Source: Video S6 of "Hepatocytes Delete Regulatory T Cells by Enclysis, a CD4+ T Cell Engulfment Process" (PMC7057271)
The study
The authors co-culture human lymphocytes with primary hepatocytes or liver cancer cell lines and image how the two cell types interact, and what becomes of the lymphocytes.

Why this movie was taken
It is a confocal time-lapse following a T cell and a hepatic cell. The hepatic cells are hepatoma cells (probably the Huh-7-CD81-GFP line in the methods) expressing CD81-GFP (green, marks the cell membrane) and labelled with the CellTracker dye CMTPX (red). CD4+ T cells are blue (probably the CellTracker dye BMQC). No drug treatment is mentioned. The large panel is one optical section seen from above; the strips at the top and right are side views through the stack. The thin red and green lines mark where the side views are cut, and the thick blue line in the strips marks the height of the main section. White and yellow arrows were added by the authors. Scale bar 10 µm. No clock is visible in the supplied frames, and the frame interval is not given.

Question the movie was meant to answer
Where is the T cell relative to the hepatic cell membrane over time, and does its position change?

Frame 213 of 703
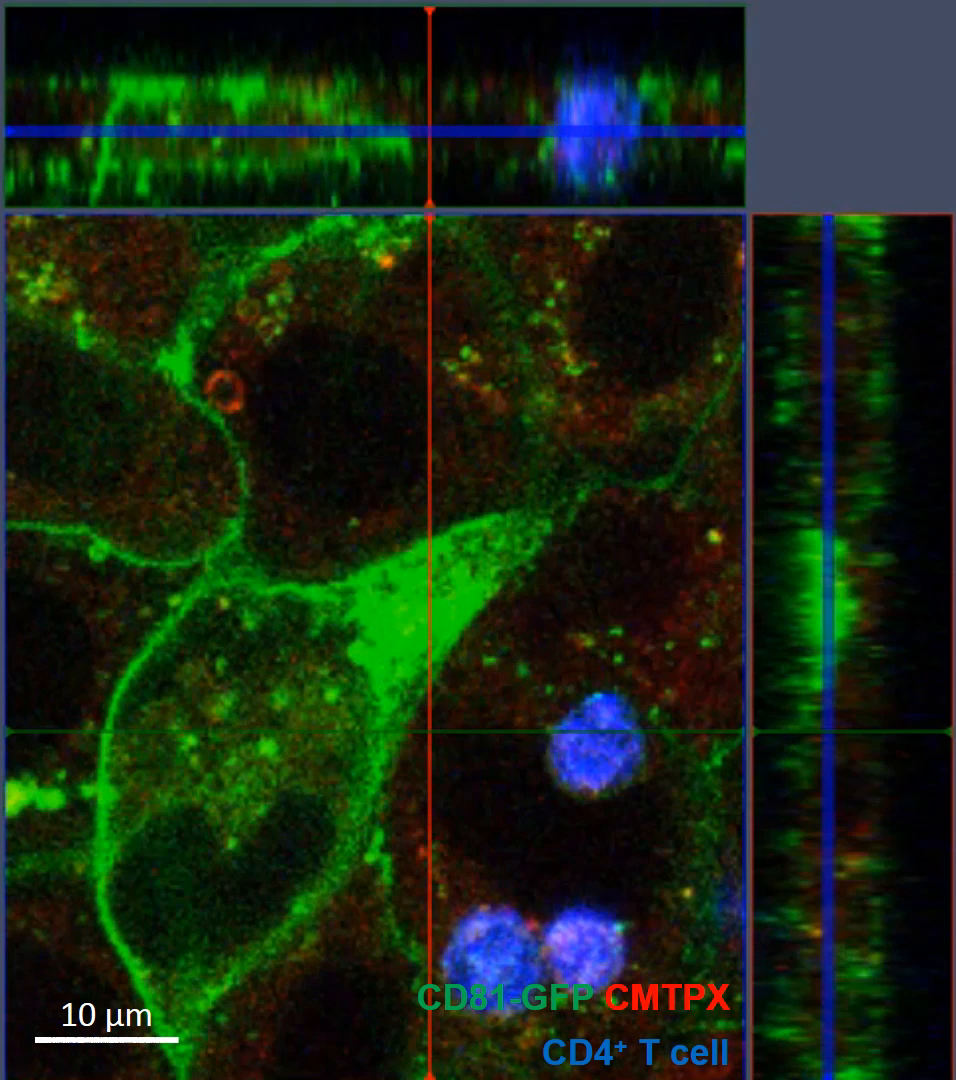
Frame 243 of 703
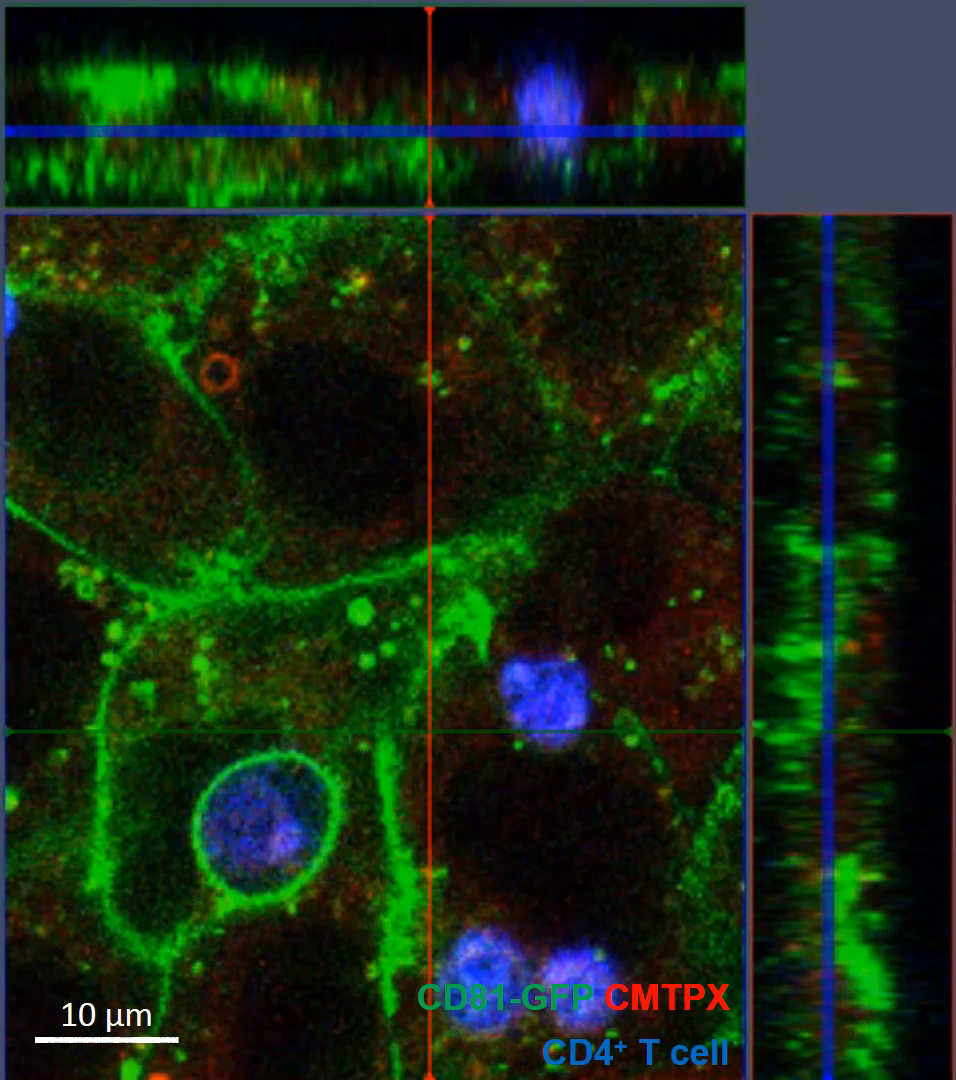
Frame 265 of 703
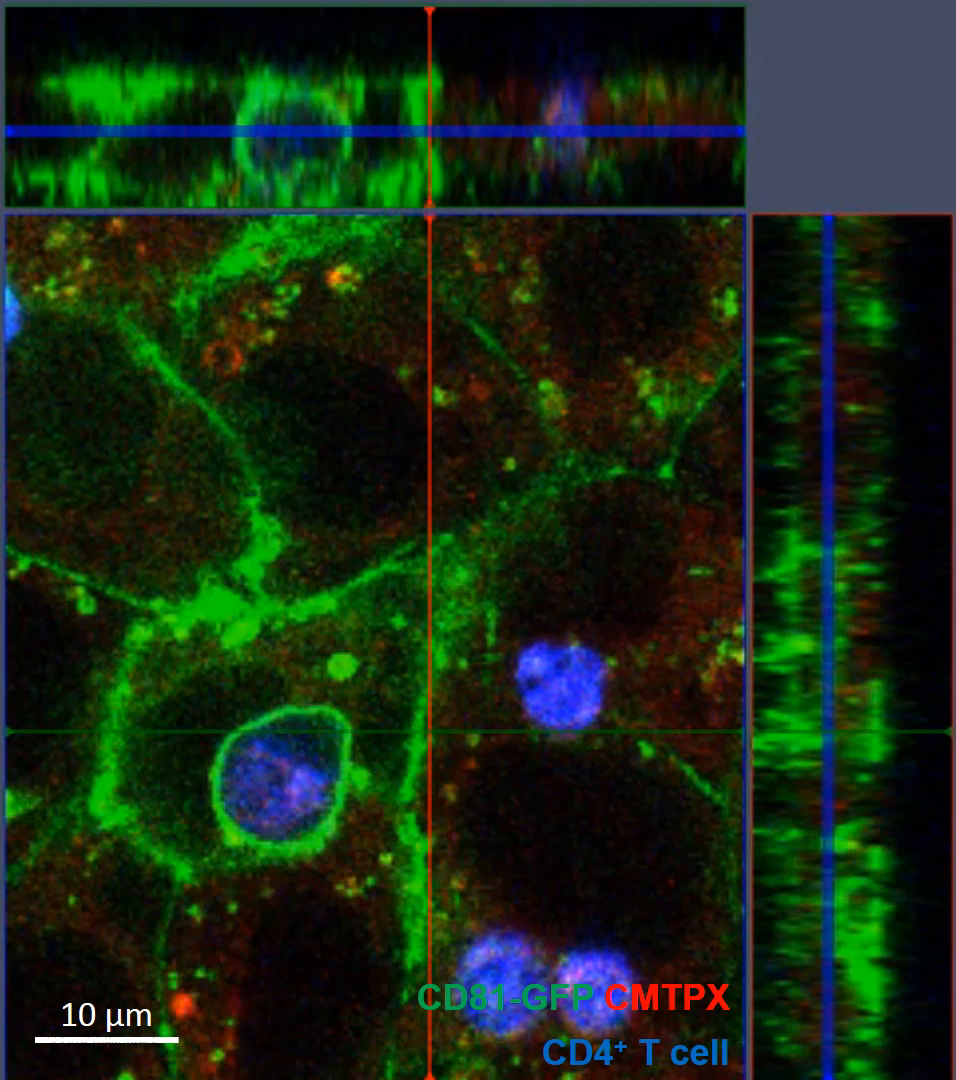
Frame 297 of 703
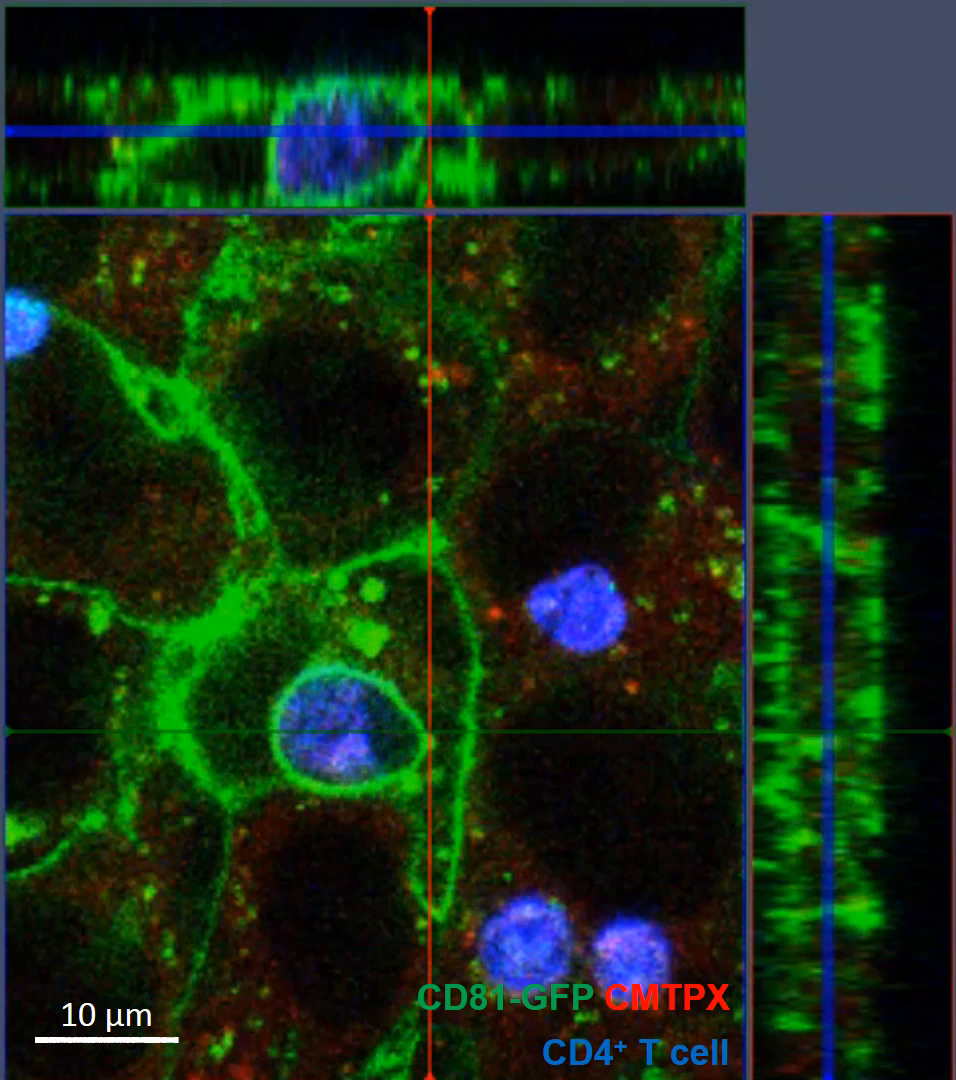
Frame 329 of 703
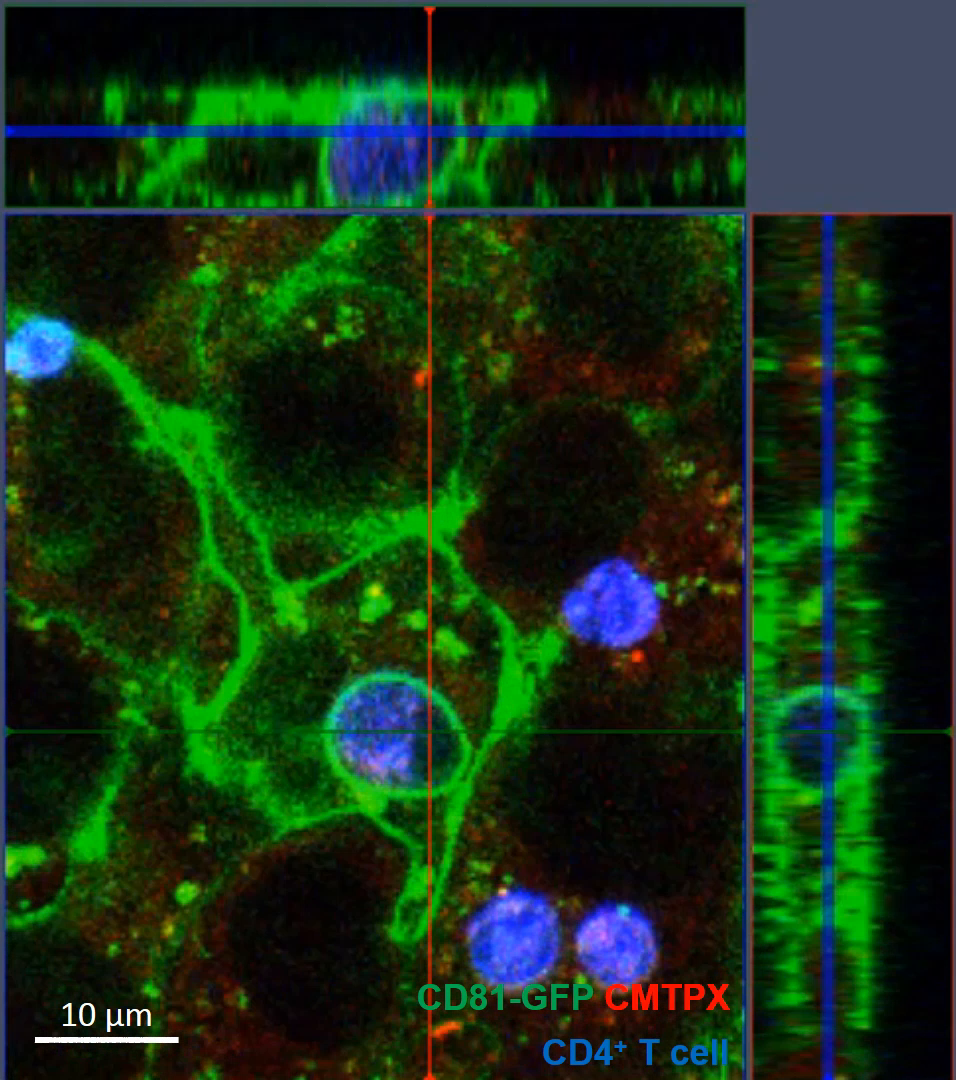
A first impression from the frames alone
The host's CD81-rich membrane store collapses as the T-cell compartment appears, and folds return as the compartment shrinks. Seen: the host builds a dense CD81-GFP wedge (frames 191-218). By frame 238 most of it is gone and a ring about 10 µm across is present. The ring later falls to about 7-7.5 µm, and a thick spiky CD81-rich patch forms at another corner during the shrinking phase (frames 396-435). Simple geometry: if the compartment is a sphere, its surface falls from about 314 to about 154 µm², so roughly half the membrane must leave, wrinkle or become denser. Inference: the wedge may be a folded membrane reserve spent on enclosure, with membrane later returned to the surface or stored in folds. The rival is coincidence, since this host folds and unfolds its border throughout. The notes treat the wedge collapse and the shrinkage separately.

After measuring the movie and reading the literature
Membrane wedge at least partly leaves focus
In one liver tumour cell a bright membrane wedge seems to vanish as the pocket around a swallowed T cell appears, but one side view shows at least part of it moved to another depth, so the movie does not show that the wedge supplied the pocket.

The first reader saw a liver tumour cell gather a dense CD81-GFP wedge, lose it as a membrane ring appeared around a T cell, and form thick patches as the ring shrank. They proposed a membrane reserve spent on enclosure and later restored. The tests that claim needs cannot be run here: whole-cell 3D GFP, unsaturated intensity, other uptake events, hosts without T cells, and tracing of wedge CD81. This is one host, one event.

The in-plane description is largely right. The movie has 44 real time points. Thick saturated membrane reached 36 µm² at frame 213, was 28 at 227 and 0 at 235, the first time point with the ring. The ring's diameter was 9.4-10 µm at first, 7.8 µm at 353 and then close to the 7 µm T cell, with the gap beside it gone.

The main link is not supported, because the main panel is one section. The red line cuts through the wedge, so the side strip shows one slice of its depth. From 227 to 235 bright area there falls 19% and integrated GFP 9%, while the in-plane share falls from 0.55 to 0.34 and signal rises just below the plane. So at least part of the wedge changed depth. Against this reading, GFP on the cut is clearly lower at 243 (-57% by area, -28% integrated). It rises again by 267, fully by integrated GFP but not by area, and other membrane may have moved under the cut.

Two comparisons favour caution. Video S5 is a z-stack of this host at frame 353 (r=0.94), where thick membrane varies from 19-39 µm² at mid depths to 184 µm² near the top. And of the 43 steps, two show falls above 20 µm²: one with the ring, one (447 to 457) with no new compartment in view. The second has no depth check of its own. The T cell was already faintly visible out of focus at 229, so the compartment's true start is unknown. Whole-stack drift is not excluded.

The return of folds is weak. Ring size and patch area are anticorrelated up to 447 (rho -0.79), and step by step (-0.44), but not over the whole record (-0.13; 45% of circular shifts as low or lower). The lower-left patch peaks after most of the shrinkage.

What remains is one compartment tightening around its T cell; the cause is untested. The paper describes fluid uptake and vesicle separation, and I found no size curve. Macropinosome shrinkage with membrane recycling (PMC9203271) and wrinkles as a phagosome reserve in neutrophils (PMC5575107) are known. Raw stacks would settle whether the wedge contributed.

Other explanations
1. Folded reserve spent on the ring (first reader), about 0.12. For: in-plane loss coincides with the ring (1 of 1 event), is the largest fall of 43 steps, and GFP on the depth cut is lower at 243. Against: GFP remains at another depth at the step itself; a similar in-plane collapse occurs with no ring; the ring may have formed earlier at another depth.
2. Ring membrane returned to surface folds during shrinkage, about 0.1. For: over 235-447 ring diameter and thick area are anticorrelated (rho -0.79, 21 time points), and their step changes over 235-575 are too (rho -0.44, p 0.01). Against: the series drift; over the full 33 time points rho is -0.13 and 45% of circular shifts are as low or lower; patches go after 457 with the ring about unchanged; thick area sums the whole section, not just this host.
3. Focus drift of the whole stack, about 0.15. The neighbour T cell's depth was too unsteady to decide, so drift is not excluded as a contributor. This would also make the in-plane loss an artefact.

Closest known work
Nearest opened: PMC5575107 (passages). Neutrophil surface wrinkles act as a membrane reservoir for phagosome completion; same idea, but local wrinkles, fast, measured by FRAP.
PMC9203271 (passages opened): macropinosomes shrink by ion and water loss, which facilitates budding and recycling of membrane; same idea as tightening with membrane return, but macrophages.
PMC7057271 (source, passages opened): same system; fluid-containing vesicle that detaches; no membrane budget.
PMC8089374 (enclysis review, passages opened): nothing on membrane supply in those passages.
PMC7247839, PMC8371123, PMC8325962: search results only, not opened.
Left as new: only the description that one T-cell compartment tightened from about 9.6 to 7-7.5 µm; the wedge-to-ring link is not established.

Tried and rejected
Integrated GFP as a membrane budget was dropped because the display is saturated. Circle fitting to the ring failed after about 361, when T-cell signal bleeds into green; wall tracing replaced it and is also biased low then. The cell-layer edge gave a constant and the neighbour T cell an unsteady depth, so neither served as a focus reference. A folder other3 was listed but could not be viewed. Mean displayed green stays at 37-52, so bleaching does not explain the wedge loss.

